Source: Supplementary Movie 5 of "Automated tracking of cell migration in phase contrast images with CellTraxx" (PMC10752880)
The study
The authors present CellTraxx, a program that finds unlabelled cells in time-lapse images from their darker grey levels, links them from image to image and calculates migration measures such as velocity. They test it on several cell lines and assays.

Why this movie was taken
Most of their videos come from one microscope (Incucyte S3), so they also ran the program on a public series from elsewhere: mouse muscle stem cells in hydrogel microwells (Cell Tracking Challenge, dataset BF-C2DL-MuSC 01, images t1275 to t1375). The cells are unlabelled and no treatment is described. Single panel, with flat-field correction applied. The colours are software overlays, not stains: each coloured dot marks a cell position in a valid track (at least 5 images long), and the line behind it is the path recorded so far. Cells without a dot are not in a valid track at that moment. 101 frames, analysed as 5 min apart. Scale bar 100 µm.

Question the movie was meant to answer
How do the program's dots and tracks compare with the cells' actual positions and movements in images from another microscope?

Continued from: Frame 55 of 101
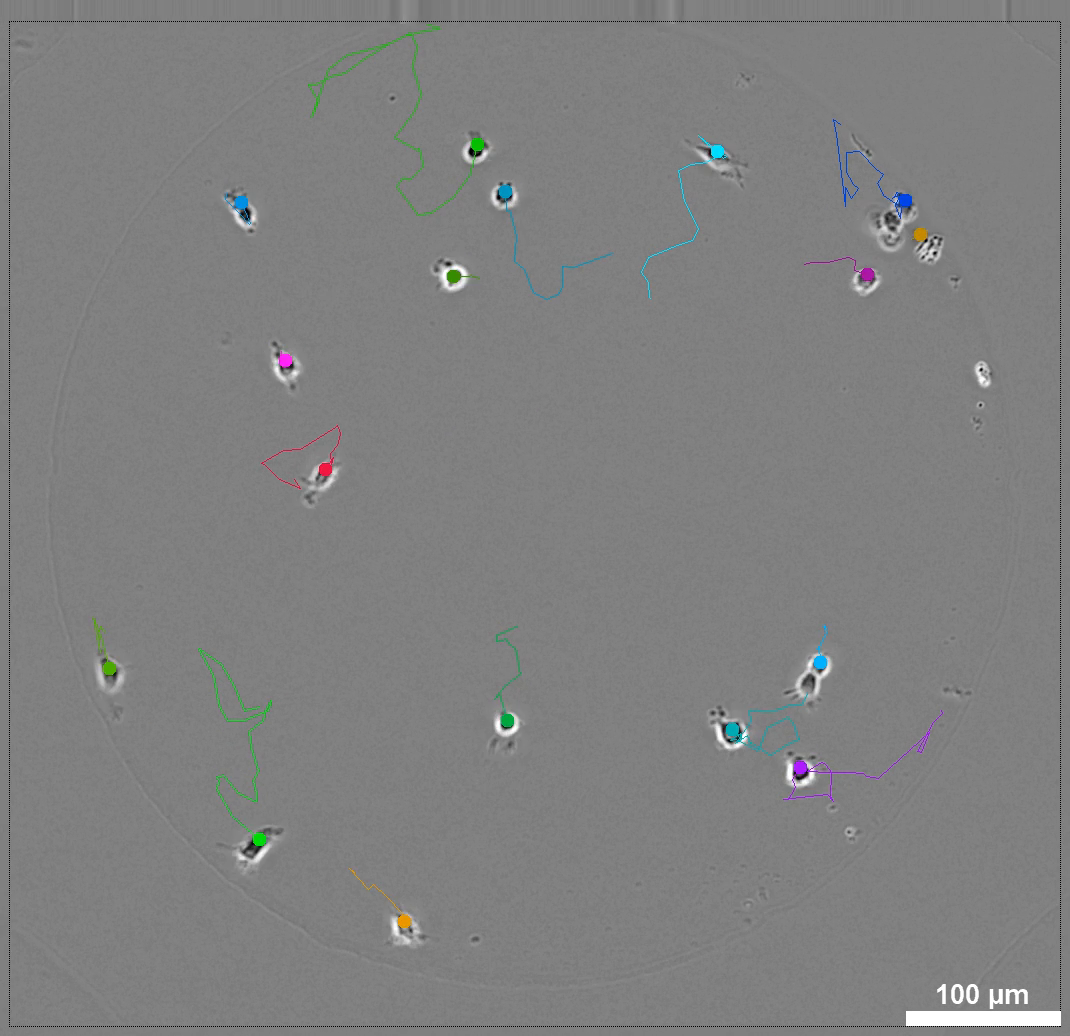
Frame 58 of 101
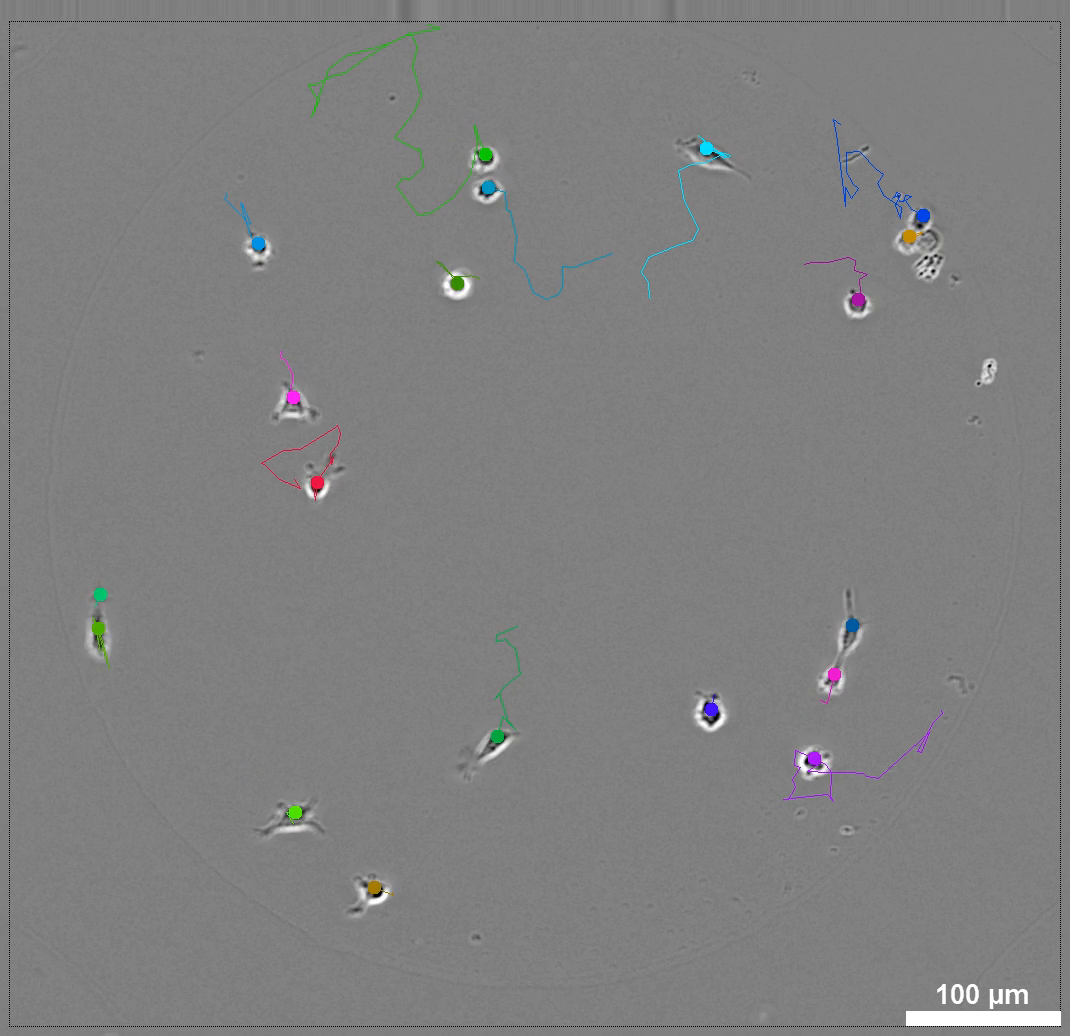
The lower-right daughters are now pulling apart, which further supports a recent division. They flatten within 5 min and stretch along their shared axis, each with a process facing away from its sister. Their bodies move from about 17 to 40 µm apart, then recoil slightly as the lower daughter withdraws its outer process and shifts toward its sister. A narrow strand still joins them, so abscission looks incomplete; renewed traction is probably drawing out the bridge. Both daughters now have dots, though the upper one changes identity.

In the upper middle, the touching pair is not a division: the cell from the top and one older daughter simply met, and both keep their tracks.

Three cells, two at lower left and one left of the new daughters, follow a process that had received a new dot and lose their old paths. At the upper right, the debris dot passes to the uncovered cell.

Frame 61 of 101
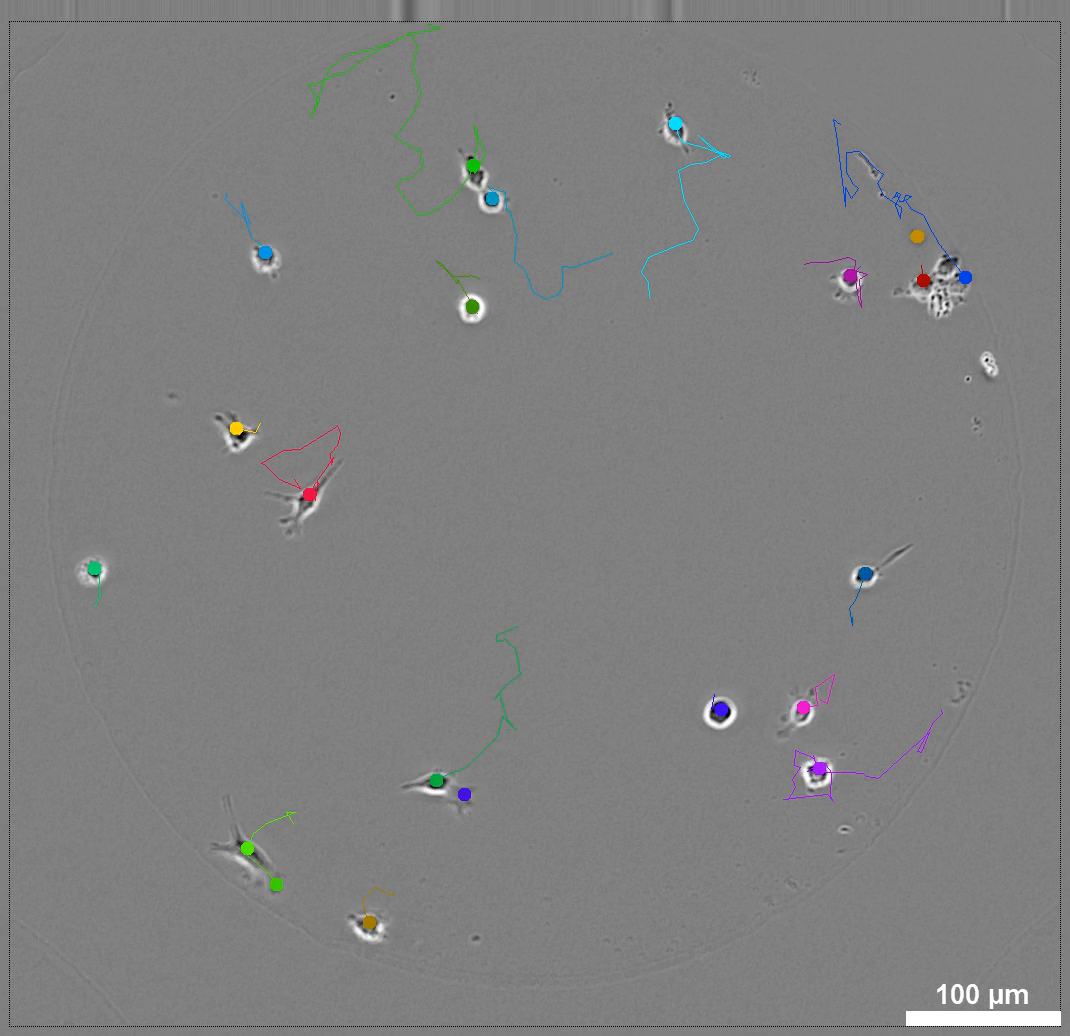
The lower-right sisters have separated, so abscission is now probably complete. The strand between them is no longer visible within 5 min, and by the end of this interval they lie about 95 µm apart. The upper daughter has rounded and sent a long process away from its sister. Both keep their dots.

The same stretch-and-snap cycle moves other cells. At the left edge, the spindle collapses onto its upper end in one step, probably as its lower adhesions fail. Left of centre, a cell stretches sideways, then its body follows the left process. In both, the process's dot replaces the cell's old track. Just below the latter, a neighbour sprouts several processes at once, so no single front dominates.

The central sisters lie side by side, then look like one smooth round body again, probably with one over the other, and still do not part. A cell left of the separated lower-right sisters also rounds up smoothly; one rounding cannot show mitosis.

At the upper right, cells crawl into the granular debris, which shifts with them, while one dot remains on empty substrate.

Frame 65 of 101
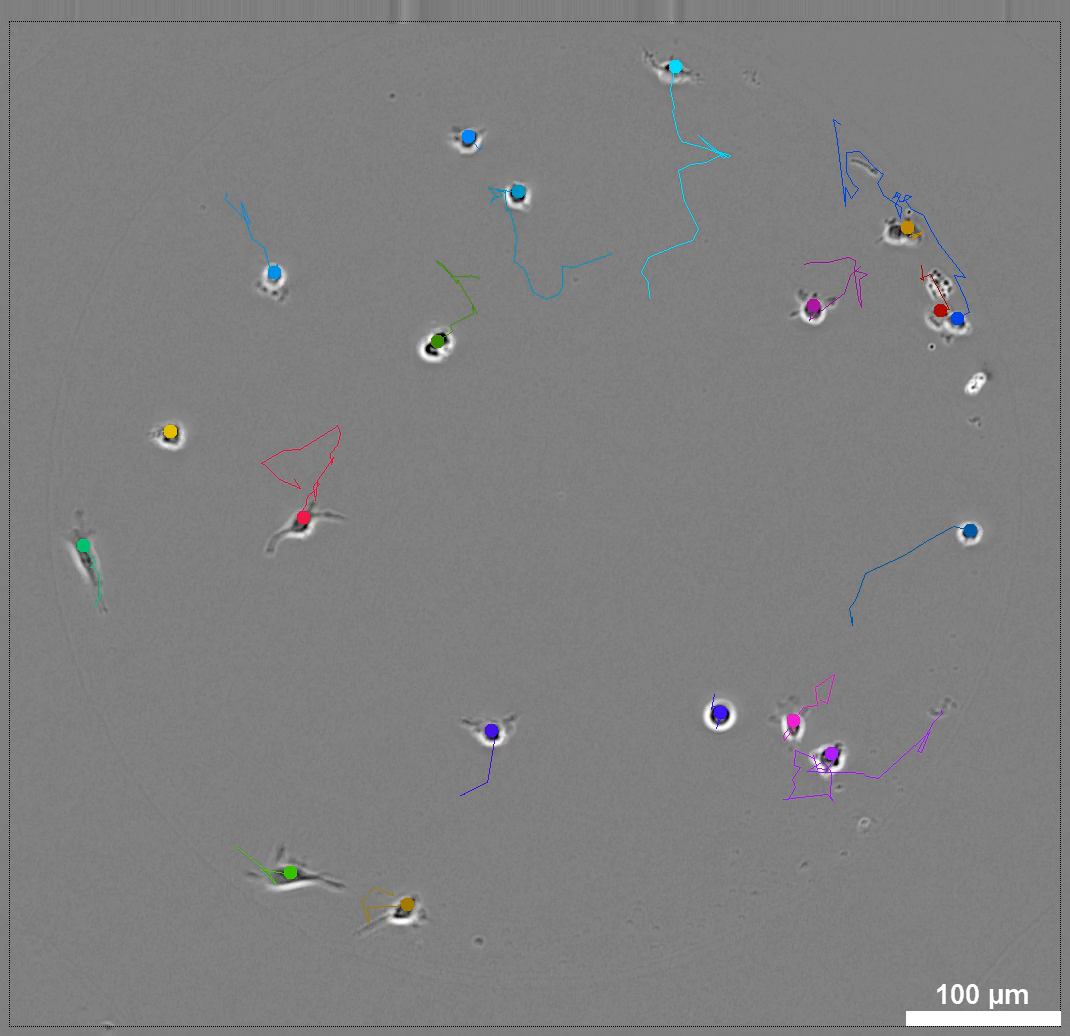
The stem cells are mostly migrating, and no new division is visible. The upper lower-right sister follows its long process about 70 µm farther from its twin over 20 min, then rounds up. Its old front probably provided the traction before being absorbed, and its track survives. The many-processed cell left of centre does the reverse: it withdraws everything, rounds up within 10 min, then sends out two new processes with little net movement. The upper-middle pair parts to about 50 µm, so that contact was transient. The central sisters still flip between two lobes and one round body, probably because they tumble over each other. The smoothly rounded lower-right cell remains undivided.

At the upper right, one cell leaves the cluster. The dot on bare substrate transfers to it, while its former neighbour's dot probably jumps to another cell. The lower-centre cell and one upper-middle cell lose long paths to new dots on their processes.

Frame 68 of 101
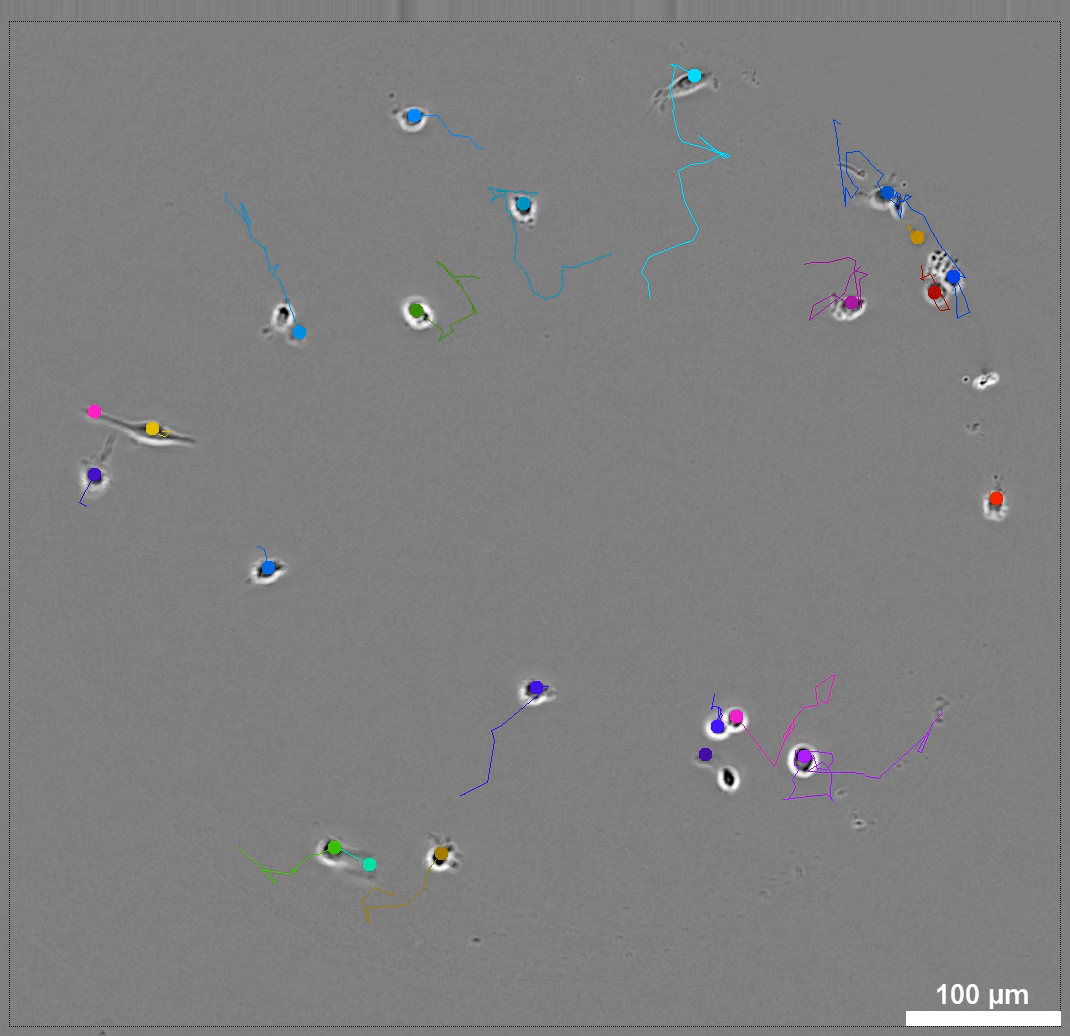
The smoothly rounded lower-right cell has almost certainly divided. It stays round, turns slightly oval and within the next 5 min becomes two compact, touching bodies, so its long rounding now looks mitotic. The nearby lower daughter of the previous lower-right division is a possible source of the second body, but it is accounted for separately. It crawls down until it touches another rounded cell, extends a process leftward, and its body then lies where that process had been, just below the new doublet. The rounded cell it touched stays in place and is itself now smooth and bright. The tracker swaps identities: the older daughter's path jumps onto one of the new ones, while its body goes undotted.

Elsewhere, traction and retraction move the cells. The cell left of centre becomes spindle-shaped, then snaps onto its left end within 5 min, probably as its right-hand adhesions fail. The left-edge cell rounds up toward its upper end, while its neighbour spreads to about 70 µm with little body movement. The central sisters stay together as one rounded or oval body after briefly losing their two lobes.

At the upper right, two cells shift with the granular debris, probably hauling it, while a nearby dot again marks bare substrate.

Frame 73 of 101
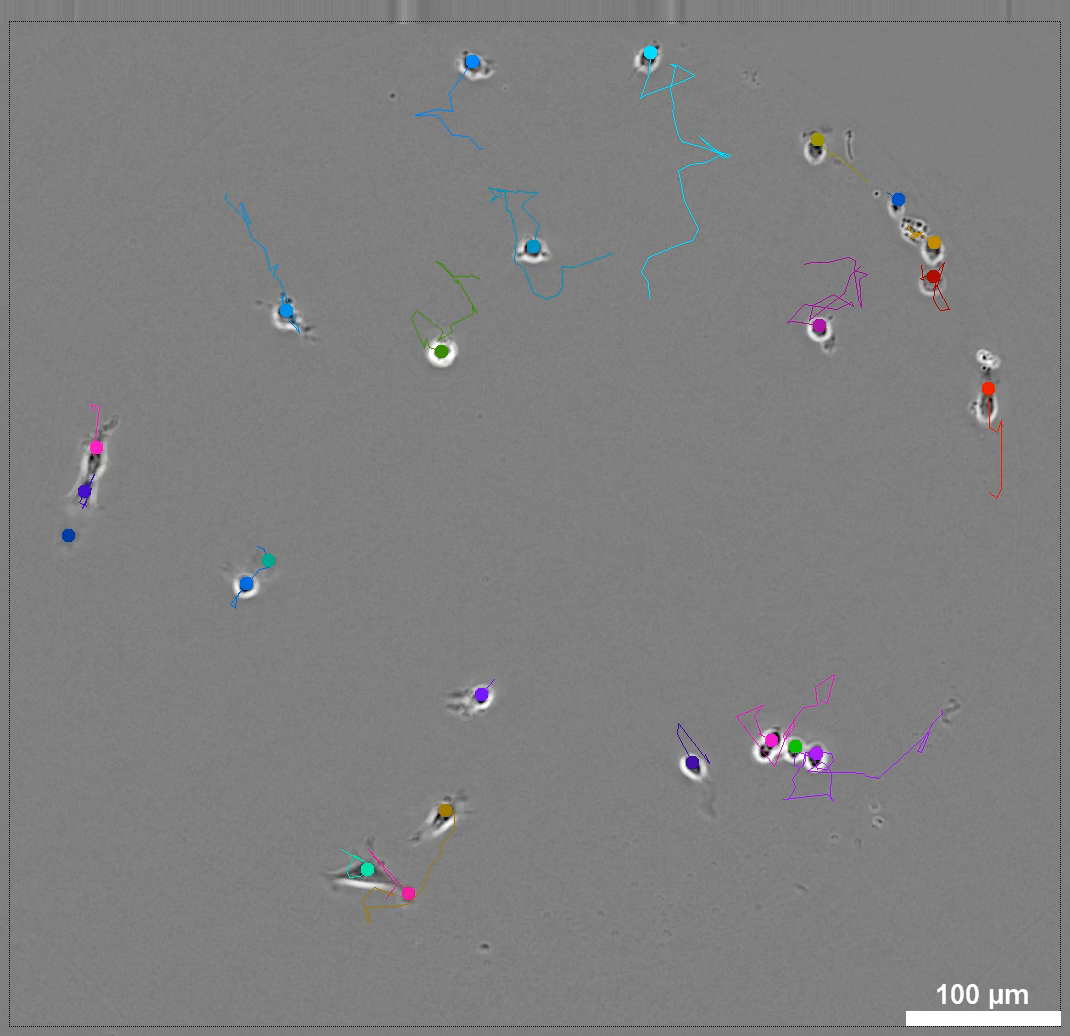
The stem cells are still dividing. At the lower right, the smooth round cell beside the last doublet stays spherical for about 20 min, then becomes two smaller touching bodies within the final 5 min, centred where it had been, while the doublet lies lobed next to them. Cytokinesis fits best. The parent is not a recent daughter: it is the separate cell that the earlier lower daughter brushed against, and its own path runs back for hours. Two unrelated neighbours have therefore divided about 25 min apart.

At the left edge, the spindle snaps onto its upper-left end within 5 min, then crawls down to its rounded neighbour. The two touch and stretch end to end, a contact rather than a division. The right-edge cell crawls about 60 µm up to debris. The central sisters again go from lobed to round.

The doublet is reduced to one dot, the lower-centre cell takes its process's identity, and an upper-right dot moves from bare substrate to a cell.

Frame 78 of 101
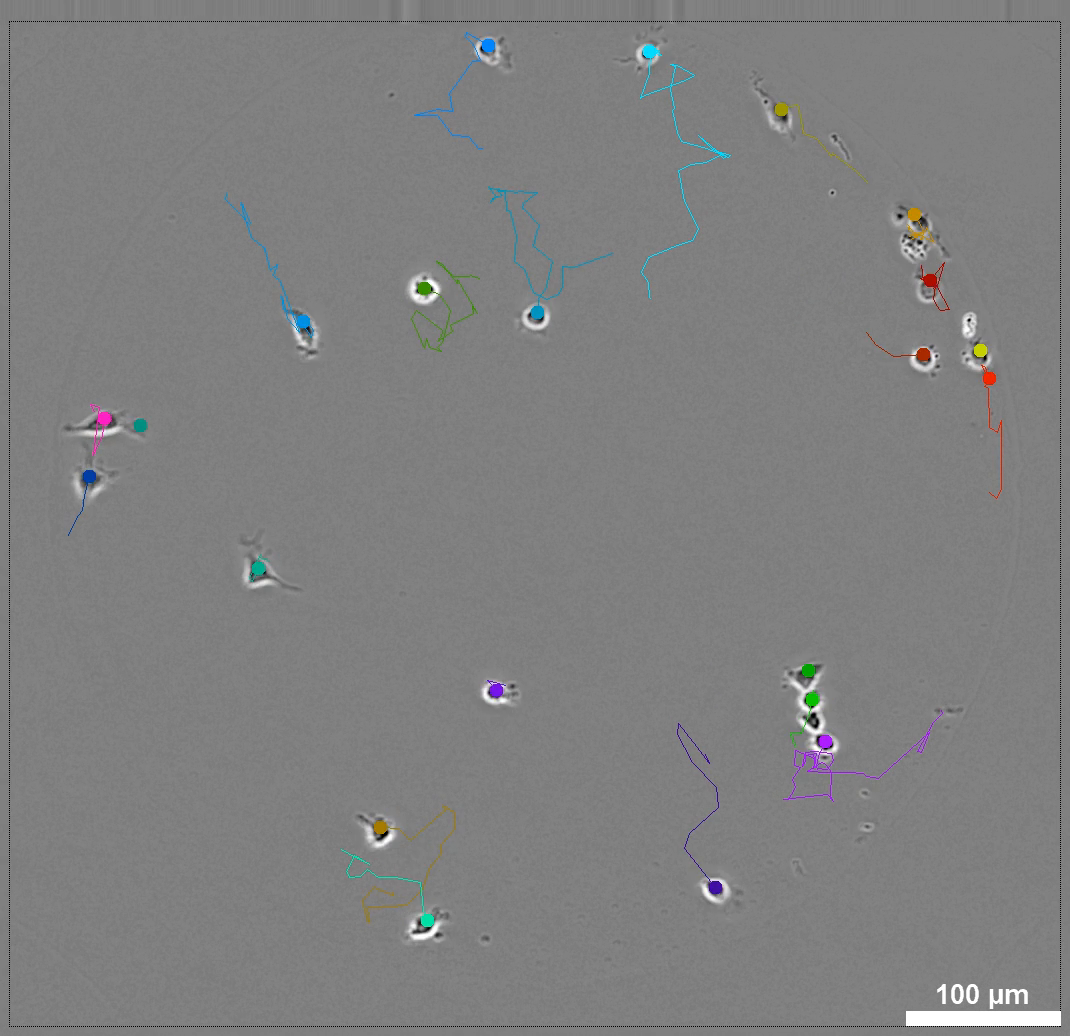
The stem cells are mostly moving, with no clear new division. At the lower right, the compact bodies swing through about a right angle within 5 min, pivoting around the dotted end cell, so they adhere to each other more firmly than to the floor. They then draw out into a chain of apparently four bodies, whose far end flattens and sprouts processes. This fits the daughters of two recent divisions, though which sister is which is lost in the swing; only three bodies have dots.

Two end-to-end contacts break without fusion or division. The left-edge pair parts within 5 min to about 55 µm, then the lower cell crawls back toward its partner. The lower-left pair touches while stretched, then both cells retract within 5 min and move about 70 µm apart.

The cell left of the chain crawls about 80 µm along successive processes and keeps its track, whereas one near the upper-right debris crawls about 70 µm toward the rim and loses its old path. The central sisters keep tumbling between lobed and round outlines without parting.

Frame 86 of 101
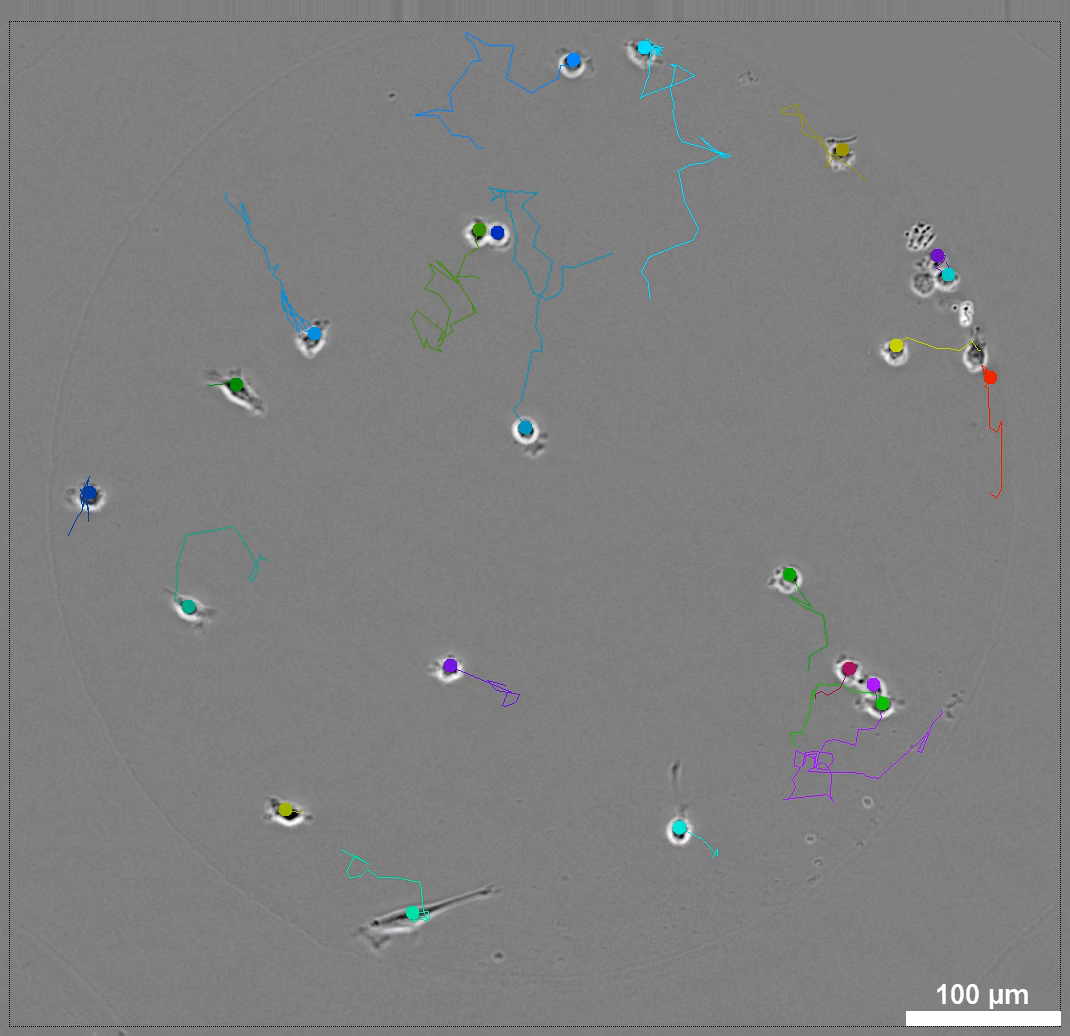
The lower-right chain breaks up, confirming four separate cells whose contacts are reversible, as two recent divisions would give. The flattened end cell pulls free within about 15 min and crawls roughly 60 µm from its starting point, its processes probably gripping the floor harder than its neighbour. One of the three compact cells then swaps partners, leaving one neighbour to touch another. All four now have dots. The central pair again shows two touching bodies, now separately dotted but still unseparated.

Elsewhere the cells crawl as before. The stretched left-edge cell collapses onto its right end and moves about 85 µm inward, taking two new identities. The bottom cell instead pulls out to nearly 100 µm while its body stays put. An upper-middle cell travels about 75 µm with a compact body and only short processes, so long processes are not essential for movement.

The lower-left cell loses its path when its process takes the dot, whereas the lower-centre cell keeps its track after the dot briefly runs ahead. At the right edge, one dot remains on bare substrate.

